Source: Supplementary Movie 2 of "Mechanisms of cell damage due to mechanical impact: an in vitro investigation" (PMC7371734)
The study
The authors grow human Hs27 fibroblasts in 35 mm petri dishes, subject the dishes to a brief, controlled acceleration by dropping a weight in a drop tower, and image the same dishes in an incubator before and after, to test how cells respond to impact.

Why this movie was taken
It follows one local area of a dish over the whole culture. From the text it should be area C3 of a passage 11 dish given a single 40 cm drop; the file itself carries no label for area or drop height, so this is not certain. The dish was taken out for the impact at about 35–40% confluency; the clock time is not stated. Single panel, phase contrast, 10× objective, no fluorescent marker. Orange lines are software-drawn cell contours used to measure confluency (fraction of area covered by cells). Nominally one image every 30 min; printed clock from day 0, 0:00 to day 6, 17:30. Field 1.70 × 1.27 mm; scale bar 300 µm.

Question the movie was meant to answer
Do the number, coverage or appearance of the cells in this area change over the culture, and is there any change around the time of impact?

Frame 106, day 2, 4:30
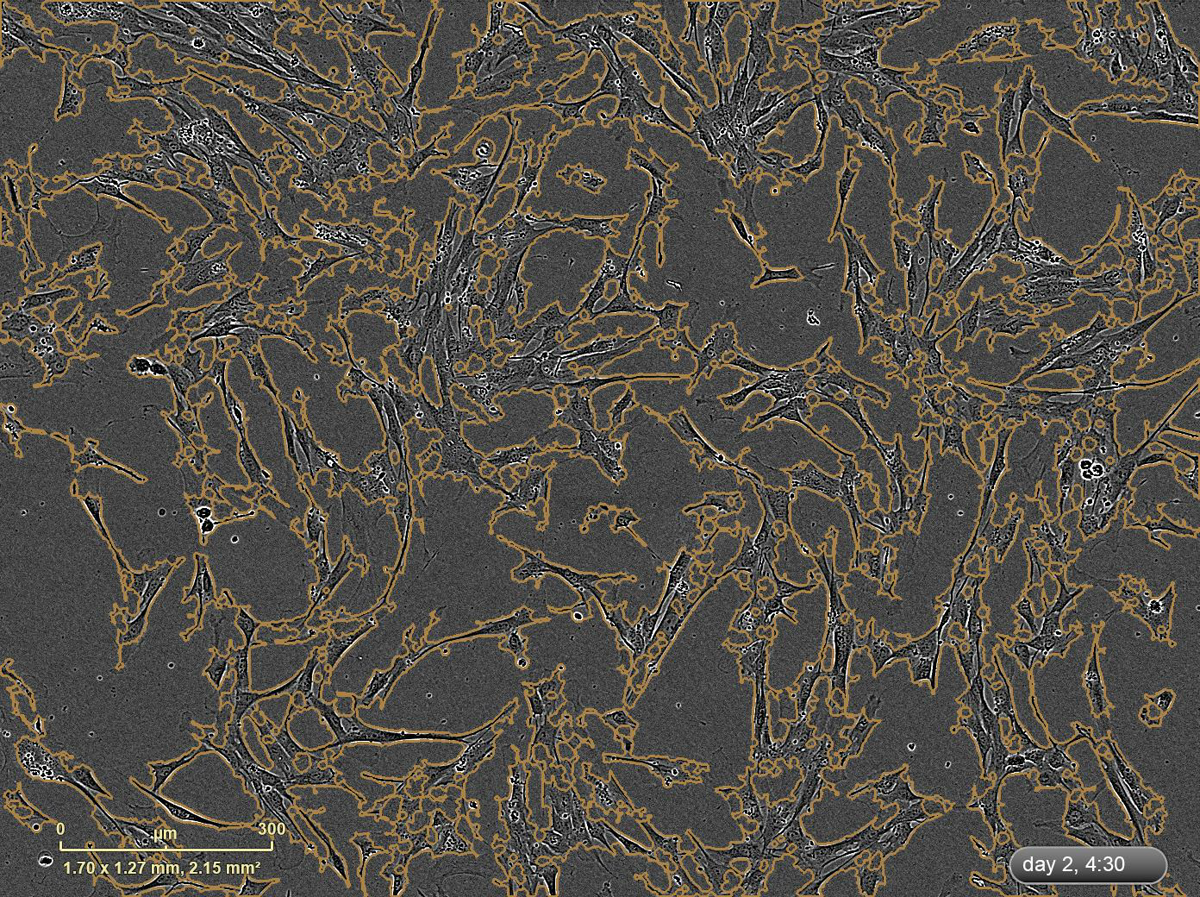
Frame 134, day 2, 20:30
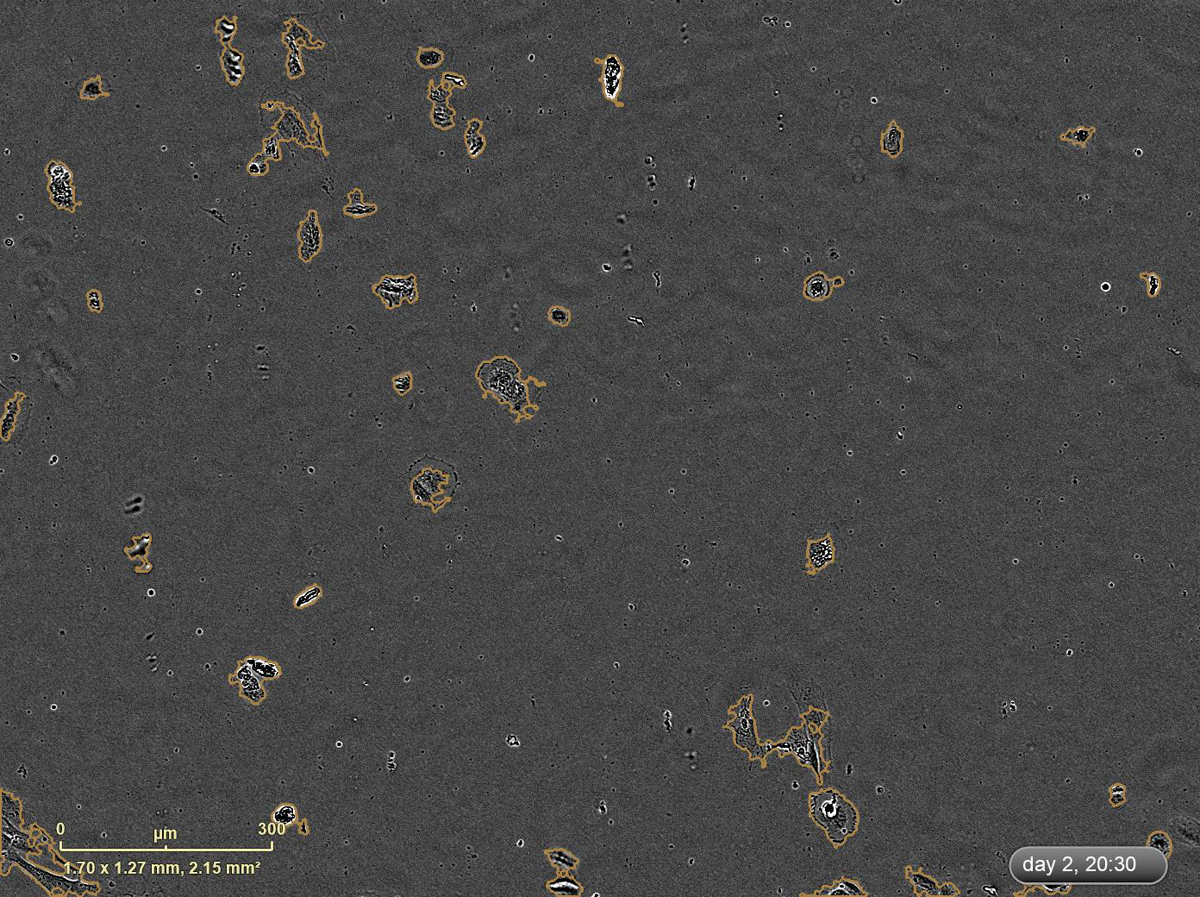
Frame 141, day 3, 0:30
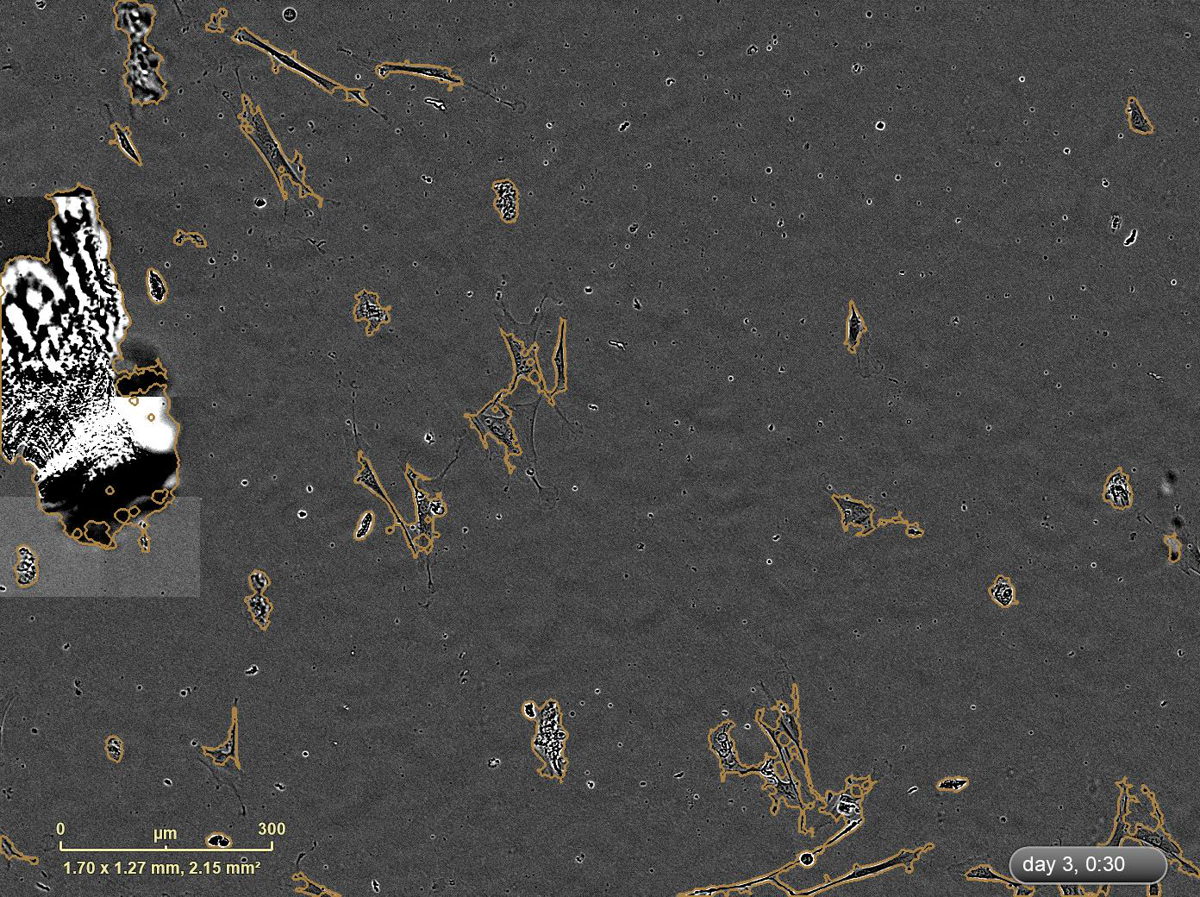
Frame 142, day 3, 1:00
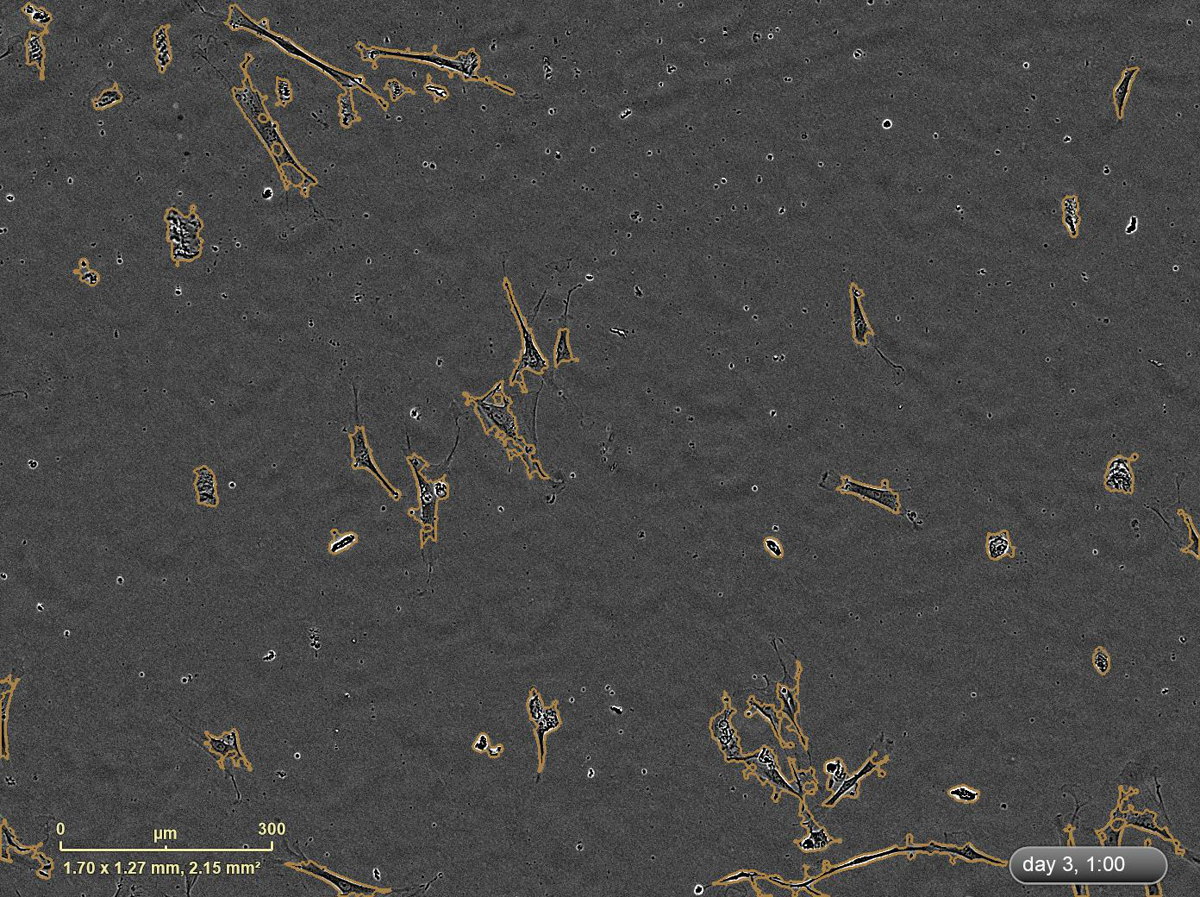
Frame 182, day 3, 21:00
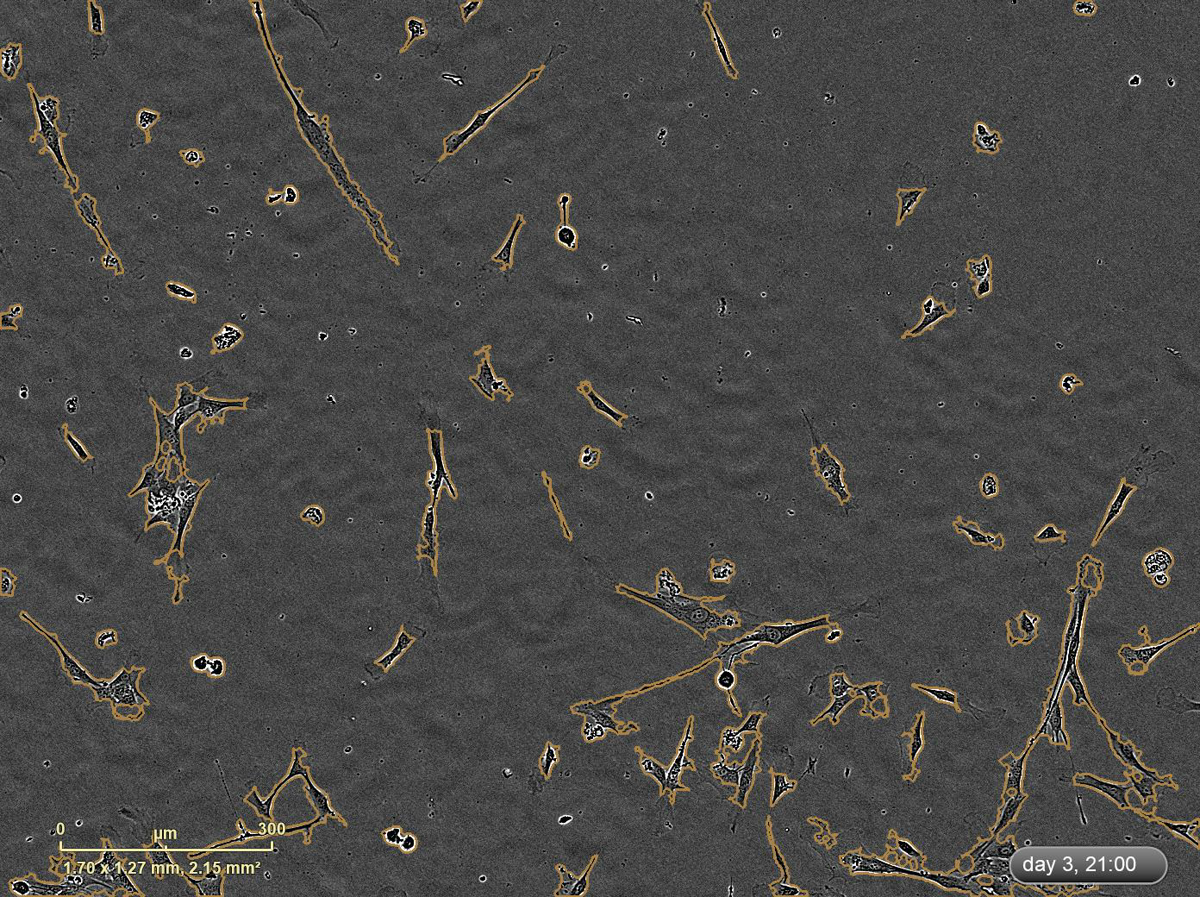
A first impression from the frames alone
Almost the whole attached population is lost in one step, with no preceding rounding wave, while a few cells stay spread or respread. Seen: a network covering about 60% by eye at 19:00 is reduced to about 3% at 20:30. Fixed plastic marks return turned by about 5 degrees and slightly shifted, so this is the same patch. A few spread cells persist at the upper left and lower edge. Established: slow death or ordinary migration does not clear a spread fibroblast layer this completely in 90 min, whereas mechanical stripping can. Inference: adhesion failed as a threshold event at the drop, by fluid shear or cavitation, or during handling. The near all-or-none local loss, with patches retained at the margins, suggests a local hydrodynamic or cavitation footprint rather than uniform inertial damage to each cell.

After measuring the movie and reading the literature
Nearly all cells vanish across the impact break
In one filmed patch, a dense layer of skin cells is almost completely gone when the dish returns from what is most probably the impact test; the paper already reports such a loss and attributes it to cavitation bubbles.

The cause cannot be tested in this movie: the drop is not filmed, the file has no label, and no map places bubbles over the bare patch. What can be tested is the loss, and it is real, as one event in one field of one dish.

In the last image before the break the fibroblasts form a spread, crowded network; in the next, 90 minutes later by the clock, the plastic is nearly bare. Cell-like texture falls from 0.86 to 0.13 of the field after rising until then, and software contours enclose 2.9% afterwards. All nine of nine sectors lose most of their cells.

It is the same patch. Static marks align after a turn of -4.75 degrees and a small shift, at z = 51.6 against 5.3 for a mirrored control, although two cruder attempts failed or were weak. The lack of a rounding wave is only partly supported: a round-body detector finds 86 objects at seeding and 3 to 14 in the last eight frames, but a bright-blob count jumps to 82 in the very last one, and the gap itself is unseen.

The cavitation reading is the paper's own. The authors report C3 dropping from about 40 to 3% after a 40 cm drop, plot it in Figure 4f and cite this movie. The control the first reader asked for exists: Control 2, handled but not dropped, shows no such loss in their plots, nor does a 30 cm drop. Bubbles appear at the dish bottom in a high-speed film, and Figure 5 shows other bare areas.

Some evidence does not fit neatly. The Figure 4g images do not look like these frames, and the C3 curve ends far below full cover by eye while the movie ends nearly full. C3 comprises four areas, which may explain both. Air forced from the lid, which the authors show elsewhere, or a mishap with this dish remain smaller possibilities. The adhesion threshold and the hydrodynamic footprint are inference. Of five other movies opened, none shows cells across an impact.

Cavitation from a flyer-plate impact leaves similar cell-free lesions in glioma and neuroblastoma cultures. The supplement's images could not be displayed, so Figures S5 and S6 were read by caption only. Nothing new is left: the finding is confirmed and is the paper's headline result, so I score it low.

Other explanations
1. Handling or medium removal alone, about 9%. For: medium is added and the dish assembled and disassembled around the drop, and the rotation shows the dish was moved. Against: Control 2 had the same handling without loss in the paper's plots. A dish-specific accident is not excluded.
2. Trapped air driven into the medium, about 8%. For: the paper shows this in Movie 1 and warns it damages cells; small bubbles also sit under the film in Movie 3. Against: the authors filled the dish to remove air, and bubbles form at the bottom in Movie 3.
3. Uniform inertial damage, about 1%. Against: other areas of the 40 cm dish keep growing and the 30 cm drop (~1,000 g) shows no loss.
4. Slow death or migration, about 1%. Against: no sustained decline before the break.
5. Different field or a splice, about 1%. Against: registration at z = 51.6; for: the two weak point-matching attempts.

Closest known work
PMC7371734 (source, opened in part): same kind of event, by its citation this very movie, and the same explanation. It does not resolve how cavitation detaches cells.
PMC4734234 (nearest other, opened in part): flyer-plate trauma with cavitation leaves a continuous cell-free zone in glioma and neuroblastoma cultures, a sparser periphery and later regrowth. Same: abrupt local bare lesion. Differs: cell types, fragment impact, medium replaced afterwards, first image about 0.9 h later.
PMC10670461 (opened in part): fluid flow and air bubbles detach adherent cancer cells on a random positioning machine. Same: bubbles and flow remove cells. Differs: slow continuous motion, no impact.
PMC6203720 (search listing only): acceleration-induced cavitation in gels; no cell loss in the text seen.
Left as new: nothing established.

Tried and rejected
Mark matching from short medians failed to align the halves; a longer version was weakly above its mirror control and its own pre-break control was no better; replaced by whole-image correlation over angles with a mirror control. Hole-filling of contours underestimates dense fields, so it was used only for sparse frames. A bright-spot threshold of 150 found almost nothing except a large floating object in frame 141 and was dropped. The bright-blob count mixes halos with round cells and is reported as a contrary reading. The 4g panels were considered as a direct match to frames 133/134 and not accepted.

